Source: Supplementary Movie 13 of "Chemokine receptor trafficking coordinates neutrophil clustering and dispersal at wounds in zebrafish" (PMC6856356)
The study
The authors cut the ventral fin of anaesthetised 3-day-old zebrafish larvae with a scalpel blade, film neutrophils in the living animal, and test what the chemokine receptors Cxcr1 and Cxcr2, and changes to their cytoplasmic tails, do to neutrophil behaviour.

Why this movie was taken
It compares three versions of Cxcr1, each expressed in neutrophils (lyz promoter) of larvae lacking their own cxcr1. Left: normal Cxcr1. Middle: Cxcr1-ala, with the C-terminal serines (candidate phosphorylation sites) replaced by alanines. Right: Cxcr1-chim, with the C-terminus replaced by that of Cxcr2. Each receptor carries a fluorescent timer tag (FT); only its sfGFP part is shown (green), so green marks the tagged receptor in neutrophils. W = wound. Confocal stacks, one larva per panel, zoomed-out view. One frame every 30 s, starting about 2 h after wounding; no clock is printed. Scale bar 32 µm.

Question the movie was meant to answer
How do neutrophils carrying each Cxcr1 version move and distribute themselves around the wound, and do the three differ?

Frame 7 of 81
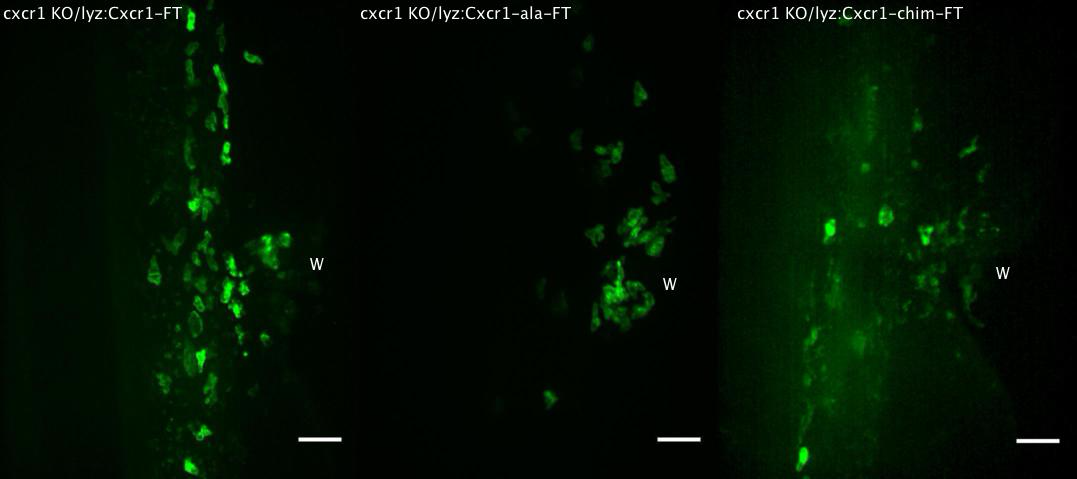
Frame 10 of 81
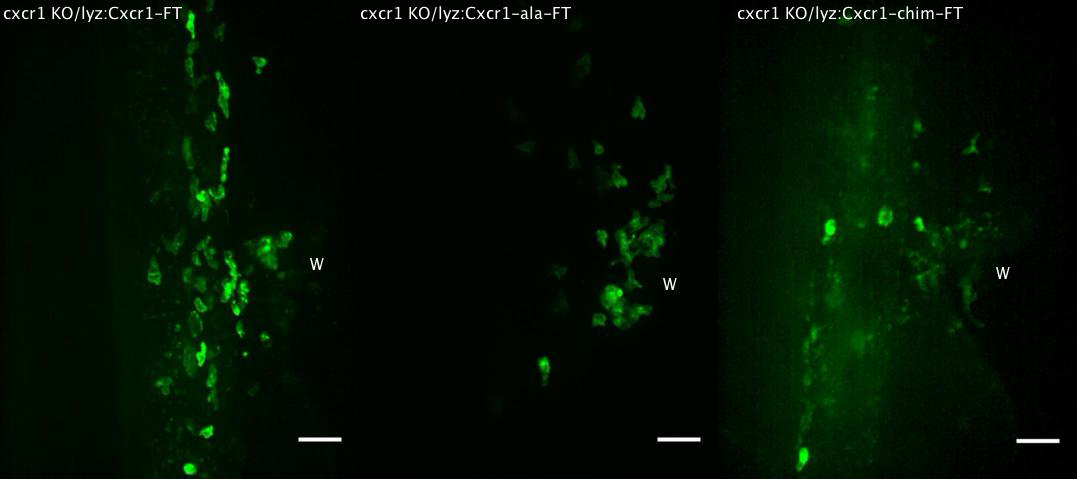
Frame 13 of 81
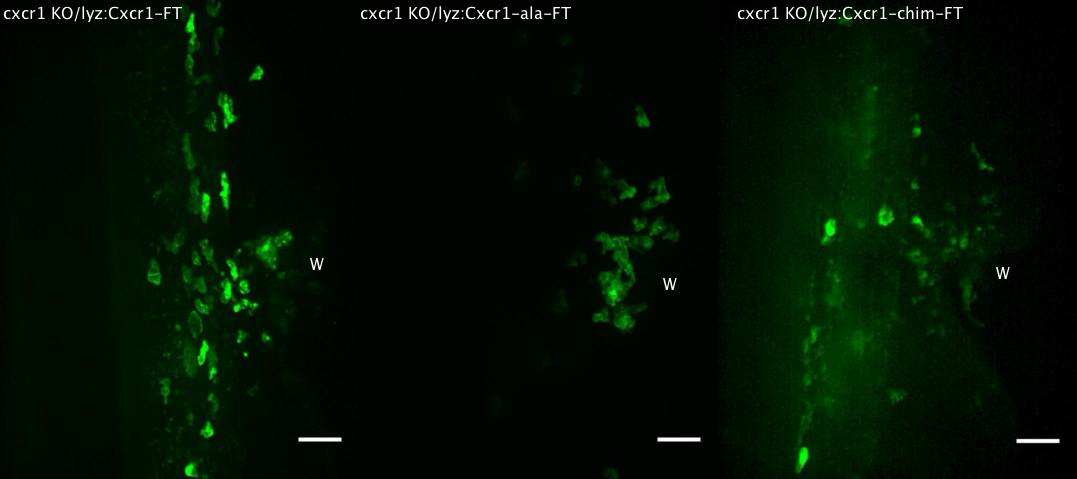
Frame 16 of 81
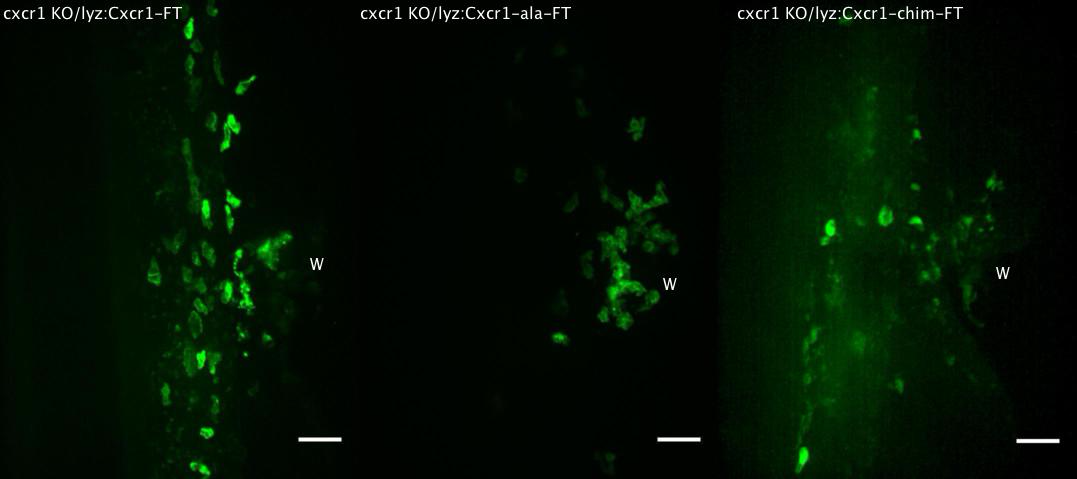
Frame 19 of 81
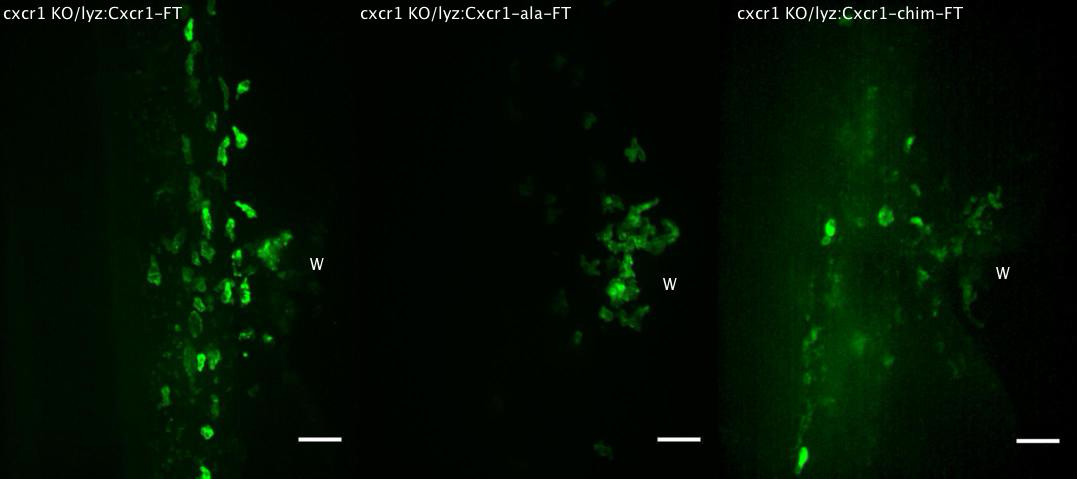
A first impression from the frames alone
The crowd splits repeatedly at about the same level, perhaps quasi-periodically. Seen: the upper and lower masses are separated or nearly so around frames 7-10, 22, 28-30, 42, 55-57, 67 and 76-78, and joined by a column or crescent in between. Gaps recur every few minutes, mostly about 5-7 min apart, at roughly the same level along the wound. Established: neutrophil swarms relay LTB4 and chemokines and can desensitise to them. Inference: two attractant foci may compete, with cells between them alternately recruited and released. A fixed tissue notch or ridge could instead set the gap's position. A static wound gradient alone would not predict repeated splitting. The spacing comes from irregularly sampled frames, so periodicity is a hypothesis.

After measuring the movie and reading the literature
Crowd of immune cells thins at wound notch
In one larva, the thin strip of neutrophils joining two groups beside a fin cut broke and refilled about five times in 50 minutes, about as often as independently wandering cells would leave it empty, and no regular rhythm was shown.

Neutrophils in this one Cxcr1-ala larva form a C beside the wound label. Averaged over time, two thick arms are joined by a thin strip. The paper draws the occupied wound area as a crescent and outlines V-shaped cuts in other larvae. That a notch shapes this crowd is inferred; no brightfield or depth data are available.

The strip does break. In Movie 13 the masses are disconnected in 11 episodes at a middle threshold. In the enlarged Movie 9 of the same larva, the notch band opens in six episodes at a strict threshold, five at a middle one and three at a lenient one. Cells can be seen drawing away and refilling the strip in frames 26-34. Total signal varies by only 4%, so loss of focus over the whole field is not the cause. The narrowest points near frames 26-28 and 68 lie lower than the notch.

A rhythm was not shown. Intervals run from 5.5 to 12.75 minutes, and no spectral peak exceeds correlated noise. Power was adequate only for a strong rhythm. Against my reading, the bridge has an autocorrelation bump at 12 minutes that lies above all six settings of my later simulation. It was picked after looking and spans about four cycles, so it is a lead only.

Chance movement accounts for how often the strip opens. Forty-five independent simulated cells, matched to the crowd's area and average density, open it five to six times at the middle threshold, against five observed, with matching typical width. Larger numbers open it less but overfill the crowd. An earlier, cruder one-dimensional model opened it too often. The model takes the C shape as given and does not match the timing fully.

Competition between two attractant centres was not imaged. The arms draw apart before six of six gaps near the strip, as any opening requires, but in four of six in the far arms. Neither is unusual against shifted times.

One Cxcr2-ala larva in Movie 12 has the same layout with irregular gaps, so the layout is not confined to Cxcr1-ala. I lack a clean negative control: the Cxcr2-WT crowd's width also fell nearly to zero at times.

The paper already reports large clusters and fast cells in Cxcr1-ala; Fig. 4 and Supplementary Fig. 13 add nothing on gaps. Mouse neutrophils lacking GRK2 also fail to stop at swarms. What is new is only the counting of transient gaps in one larva. More larvae with brightfield and cell tracking would settle it.

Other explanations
1) Two attractant foci alternately recruiting and releasing cells (about 9%). For: the arms move apart in 6 of 6 pre-gap windows (mean 2.0 px/frame near the bridge), though this is also what opening a gap must look like, and in the far arms only 4 of 6 do; U-L signal r=-0.73, partly forced by a constant total. Against: neither divergence is unusual against time-shifted gap times (12% and 15% of shifts as large); mid-bridge flow has no sustained rhythm (autocorrelation 0.29, 0.17, then at most 0.18). Flow in a dense projection is approximate. No signal molecule was imaged.
2) Swarm relay with desensitisation and a real rhythm (about 5%). For: the 12-min bump. Against: no spectral peak passes noise; weak rhythms would be missed.
3) Cells leaving the imaged depth or dimming as main cause (about 8%; probably contributes). For: 6 gaps fall to 3 at a lower threshold. Against: total signal steady; in frames 26-34 cells are seen withdrawing and refilling the strip.

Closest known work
Nearest: PMC6856356 (source; opened, passages and figures): same lines, reports enhanced clustering, sustained motility and a crescent wound area. Left as new: only the count and timing of transient gaps in one larva. PMC9038224 (review; opened, passages): mouse neutrophils lacking GRK2, resistant to desensitisation, do not stop at swarm sites and move faster; similar restlessness, different receptor and species, no bridge gaps in the passages read. PMC7372224 (opened, passages): dense zebrafish wound clusters driven by Cx43; no split or rhythm in the passages read. PMC5507070 (opened, passages): several attractant reservoirs, only three cells left a reservoir; no alternating release. PMC8298094: search result only, not opened.

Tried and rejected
Bridge width (3 thresholds, 2 bands), mass connectivity, spectral and autocorrelation tests with sine controls, interval regularity, 1D and area-matched 2D independent-cell simulations, optical-flow divergence at gaps against time shifts, band correlations, duplicate-frame and focus checks. Movie 12 Cxcr2-ala: no period (p=0.38 signal, 0.52 width). Flow divergence against bridge change gave r=-0.30, opposite to a simple pull-apart model. Cxcr2-WT width was not a clean negative control: across rows 235-315 it too fell to 0.2 px at its lowest (median of minima 30.6), so I cannot claim gaps are absent in a single compact crowd. Searches on rhythm or shuttling returned nothing relevant.

